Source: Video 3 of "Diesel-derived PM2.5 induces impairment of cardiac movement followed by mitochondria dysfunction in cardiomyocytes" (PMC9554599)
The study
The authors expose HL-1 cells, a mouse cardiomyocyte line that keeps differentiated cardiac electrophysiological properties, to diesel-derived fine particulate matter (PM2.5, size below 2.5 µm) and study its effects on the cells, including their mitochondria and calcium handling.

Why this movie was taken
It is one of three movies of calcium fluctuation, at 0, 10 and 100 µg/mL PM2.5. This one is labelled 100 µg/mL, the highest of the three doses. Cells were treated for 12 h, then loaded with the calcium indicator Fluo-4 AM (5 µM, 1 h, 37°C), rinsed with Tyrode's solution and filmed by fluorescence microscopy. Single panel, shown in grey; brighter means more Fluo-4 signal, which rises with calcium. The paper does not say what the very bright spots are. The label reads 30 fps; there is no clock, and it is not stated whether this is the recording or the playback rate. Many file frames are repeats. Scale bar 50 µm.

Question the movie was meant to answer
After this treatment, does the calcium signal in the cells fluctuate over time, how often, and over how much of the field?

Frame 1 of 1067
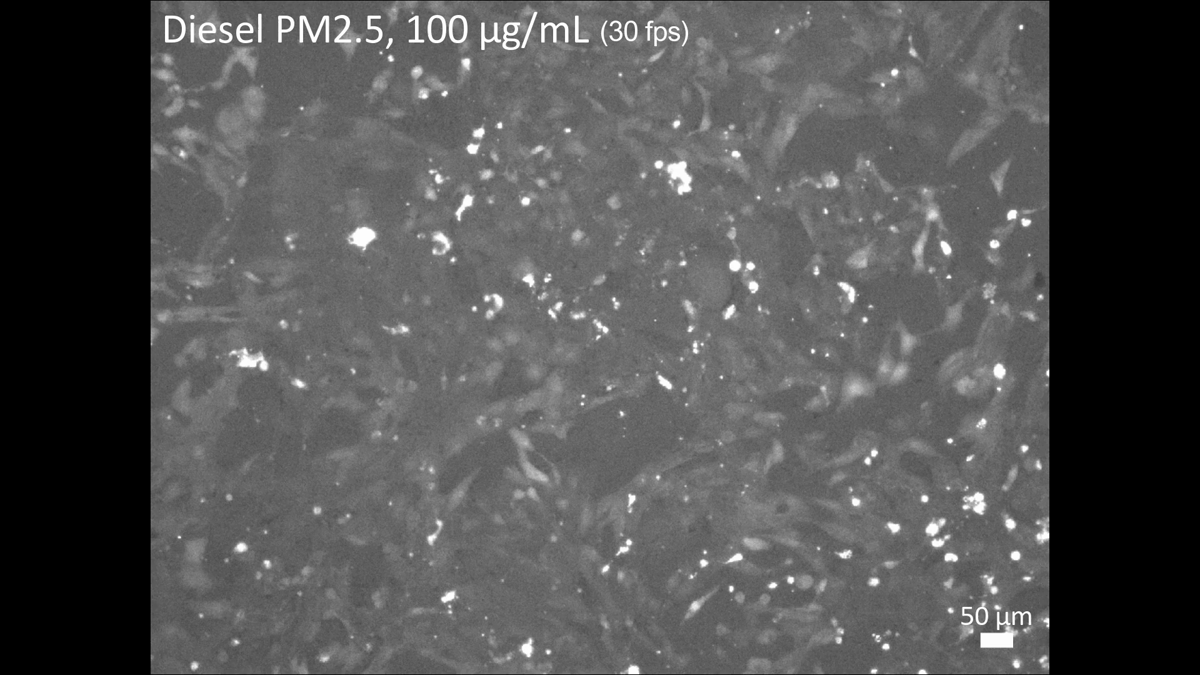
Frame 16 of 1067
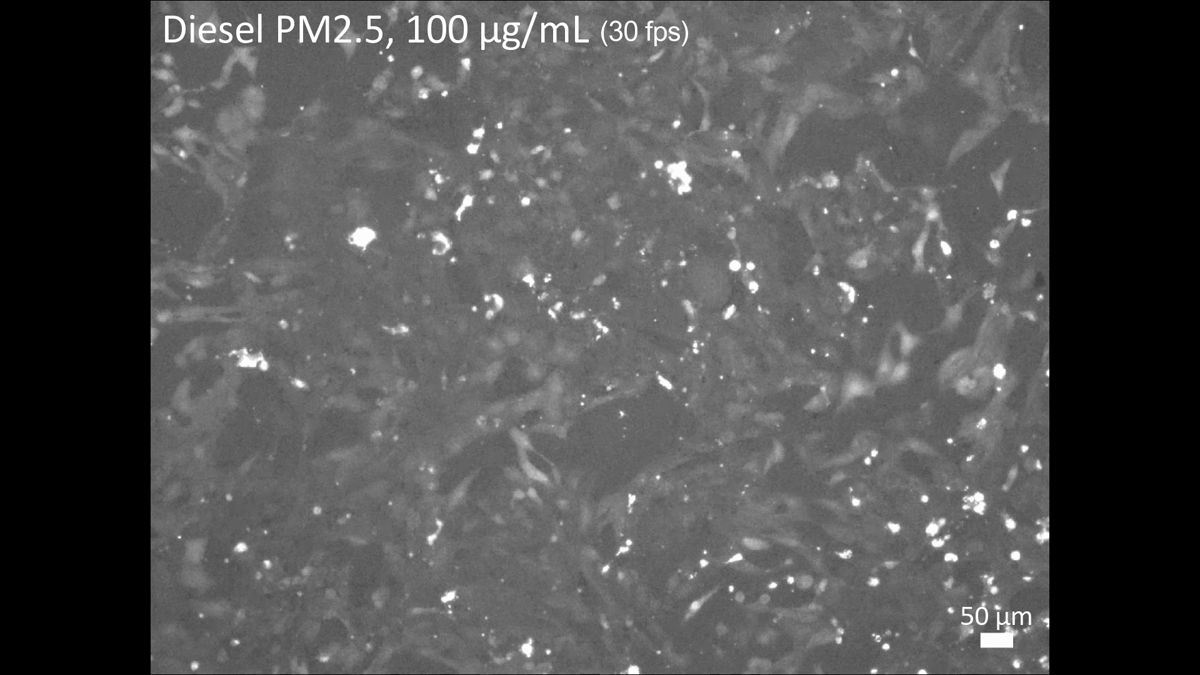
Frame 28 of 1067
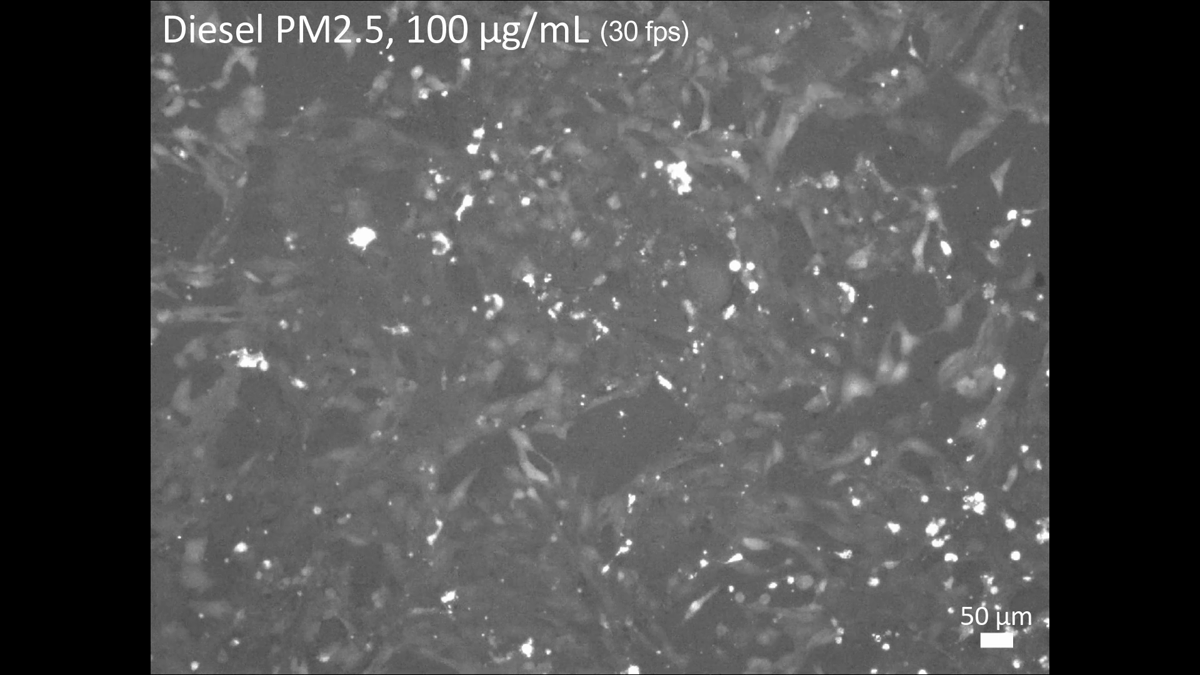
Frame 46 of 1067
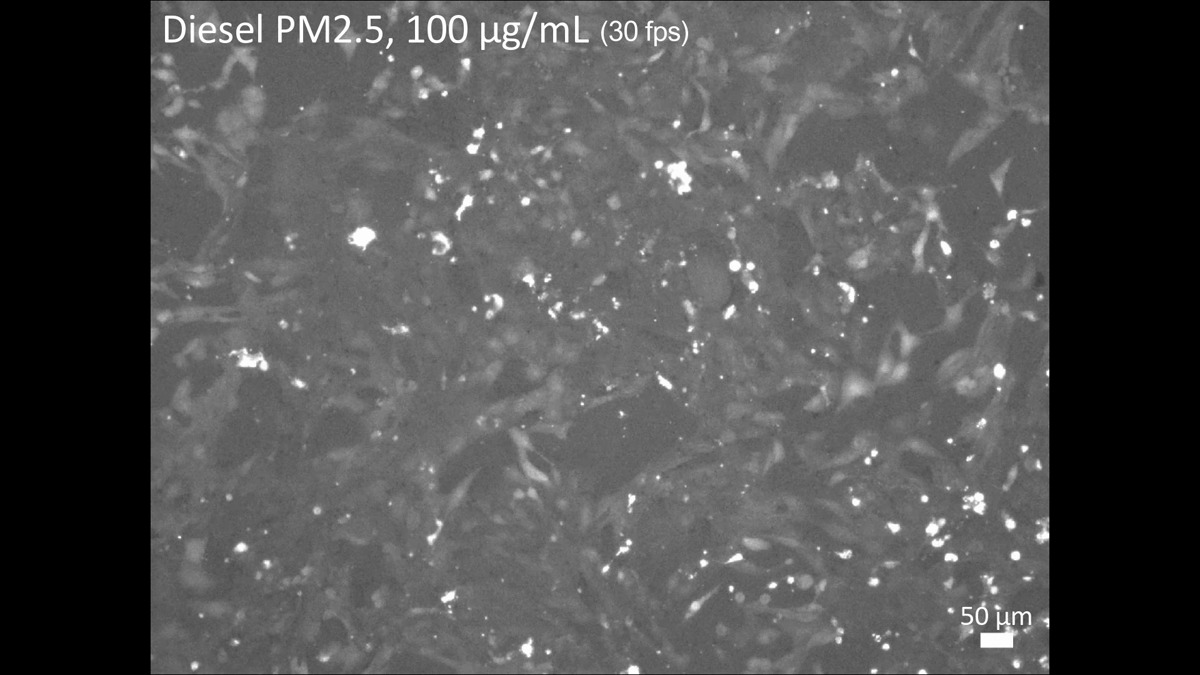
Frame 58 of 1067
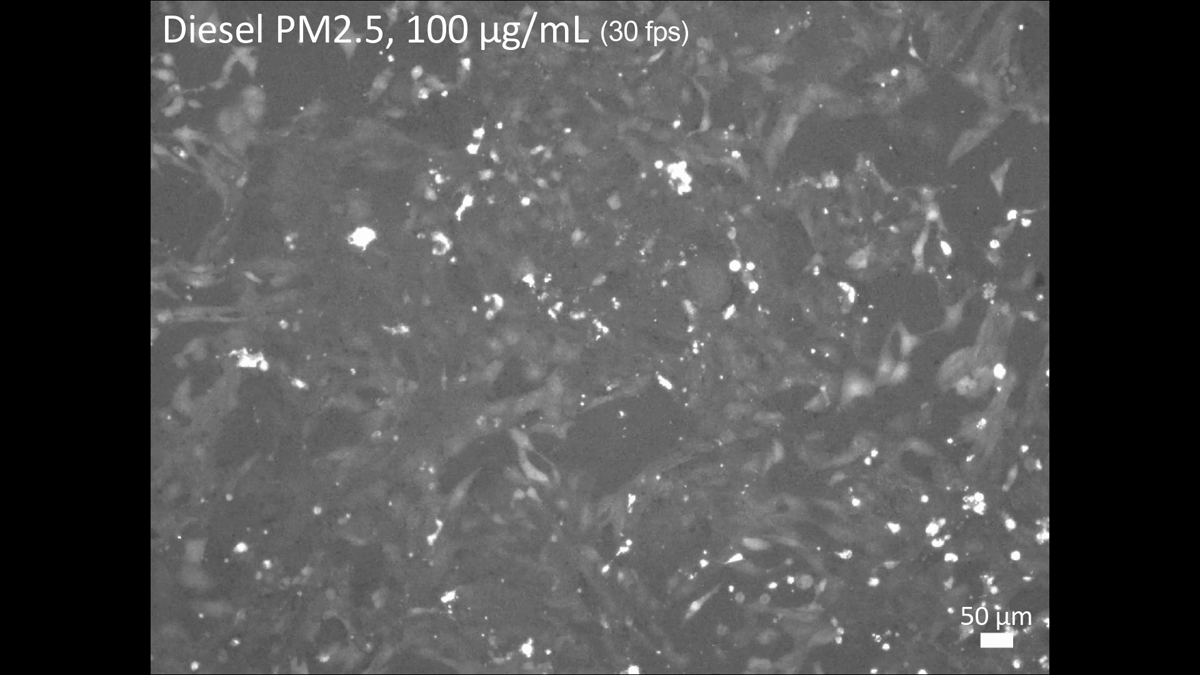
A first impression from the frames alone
Three rhythms coexist within one field, and rhythm number may rise with dose. The groups beat about every 57, 44–45 and 32 file frames throughout. Well-coupled HL-1 cells should follow the fastest pacemaker (established). My cross-movie reading was mainly one rhythm plus a small faster patch untreated, two at 10 µg/mL and three here, while rhythmic area stayed similar. The effect may therefore be fragmentation of timing rather than loss of beating. That is inference from one field per dose, and patchy density or line heterogeneity could produce it.

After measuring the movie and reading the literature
Heart-cell patches keep separate beats, dose unproven
In one high-dose field, neighbouring patches of mouse heart cells keep three clear rhythms plus a weak fourth; the untreated field has two and the low-dose field two to four, so one field per dose cannot show that the pollutant splits the beat.

What cannot be tested comes first: there is one field per dose and no density, connexin or dye-transfer data, so no effect of dose can be shown here.

The rhythms themselves are real. In the 100 µg/mL field an upper-middle group repeats every 56.5 file frames, a lower-right and right-edge group every 44, and a bright branched chain every 32, throughout. A weak fourth patch at the bottom fades midway. Shuffling time leaves under 1% of blocks rhythmic against 23%, the left quarter is almost silent (0.4%), and the groups survive background subtraction. All six pairs drift freely in phase. The chain touches the slower upper group and does not capture it, although well-coupled cells should follow the fastest pacemaker (established).

Coexisting rhythms are not special to the high dose: 3 of 3 fields have more than one, including the untreated (two). The count at 100 µg is four with small patches allowed and two with large ones only, and by that strict rule all fields have two. Weighted by area the effective number is 1.1-1.3 untreated, 2.0-2.3 at 10 µg and 2.2-2.3 at 100 µg: more in treated fields, not clearly graded.

One test went against my first reading. I expected gaps between islands to explain separate rhythms. But in the untreated field 55 of 55 near island pairs share a rhythm, against 50 of 68 at 10 µg and 14 of 19 at 100 µg. Weaker coupling after treatment is therefore a live alternative, though these pairs come from few domains in three fields.

Area is also less clear than it first looked: 36%, 35%, 23% raw, but 29%, 39%, 26% after background subtraction. The paper's six fields per dose do show a fall at 100 µg, about 55%, 56%, 32%, so 'fragmentation rather than loss of beating' does not hold at that dose.

The paper reports rate and area, and in the parts I read no number of rhythms. At 30 fps the largest 100 µg domain beats at 32/min, near the control mean of 30.7, while others reach 41 and 56. The published rate rise, with its wider spread at 100 µg, may depend on which patch was counted (inference).

The likeliest explanation is ordinary: HL-1 is functionally heterogeneous, and islands keep their own pacemakers. Toxicant-induced uncoupling is known for phthalates. I found no report for diesel particles. This is a modest new case of a known kind.

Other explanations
1. PM2.5 weakens coupling and fragments pacing. For: effective number 1.1-1.3 untreated against 2.0-2.3 treated, surviving background subtraction, and the gap test above; a phthalate does this through connexin 43 loss (PMC4370601). Against: no clear grading from 10 to 100 µg, two rhythms in control, all three fields have two when only patches of at least 300 blocks count, one field per dose, no connexin hit in keyword searches of paper and supplement. About 20-25%.
2. PM2.5 creates fast foci. For: chain at 56/min if 30 fps is real time; the paper's rates rise. Against: one chain (about 200 blocks), while the largest 100 µg domain runs at 32/min, near the control mean 30.7. About 10%; can coexist with 1.
3. Codec, lamp or frame-repeat artefact. Against: local, beat-shaped, nearly absent on the left, shuffle null under 1%, survives background subtraction. Under 2% for the three main rhythms; not excluded for the diffuse 66-68-frame component at 10 µg.
4. The 32-frame rhythm is a harmonic of a slower one. Against: 33 individual beats, no stable locking to neighbours (best index 0.25 with the 57-frame and 0.24 with the 44-frame group). Under 2%.

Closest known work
Nearest: PMC3938655 (passages opened). HL-1 is functionally heterogeneous; clones differ in contraction and conduction (4 to 41 mm/s) and a gap-junction blocker slows and blocks conduction. Same line and kind of cause; differs in having no pollutant and, in the passages read, no map of coexisting rhythms.
PMC4370601 (passages opened): phthalate DEHP lowers connexin 43 and conduction; earlier rat work cited for asynchronous beating. Same kind of toxicant effect; other chemical and cells, and rate falls.
PMC4452796 (passages opened): neonatal rat monolayers with more activation sites on soft substrate. Same multifocal activity; other cells and cause.
PMC9554599 (source, opened): rate and area only.
PMC7417656 (HL-1 under stretch): listed in a check, not opened.
Left as new: the period map of coexisting rhythms in these three fields. Checks listed no direct match for diesel or PM2.5 with desynchronised cardiomyocytes.

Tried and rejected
Tests that the dose claim needs and that cannot be run here: replicate fields and wells, cell density (Fluo-4 does not outline cells reliably), connexin staining or dye transfer.
Rejected: codec pulsing, harmonic of a slower rhythm, stable locking (best index at 100 µg 0.57 at 4:5 for the 44/57 pair, a near-rational ratio over few cycles).
Went against my own first reading: (a) the area fall at 100 µg shrinks from 36 to 23% raw to 29 to 26% after background subtraction; (b) gaps of similar size separate rhythms in treated but hardly in untreated fields; (c) 60 x 60-block windows hold two or more rhythms in 18%, 97% and 65% of cases raw (27%, 65% and 77% after subtraction), so more in both treated fields, with the order of the two treated fields depending on the method.
Uncertain: the third rhythm in the blind 10 µg count, because a diffuse 66-68-frame component is shared with dark background. The caption box was not a clean negative control, since beating cells lie under it; it was left out in a check.

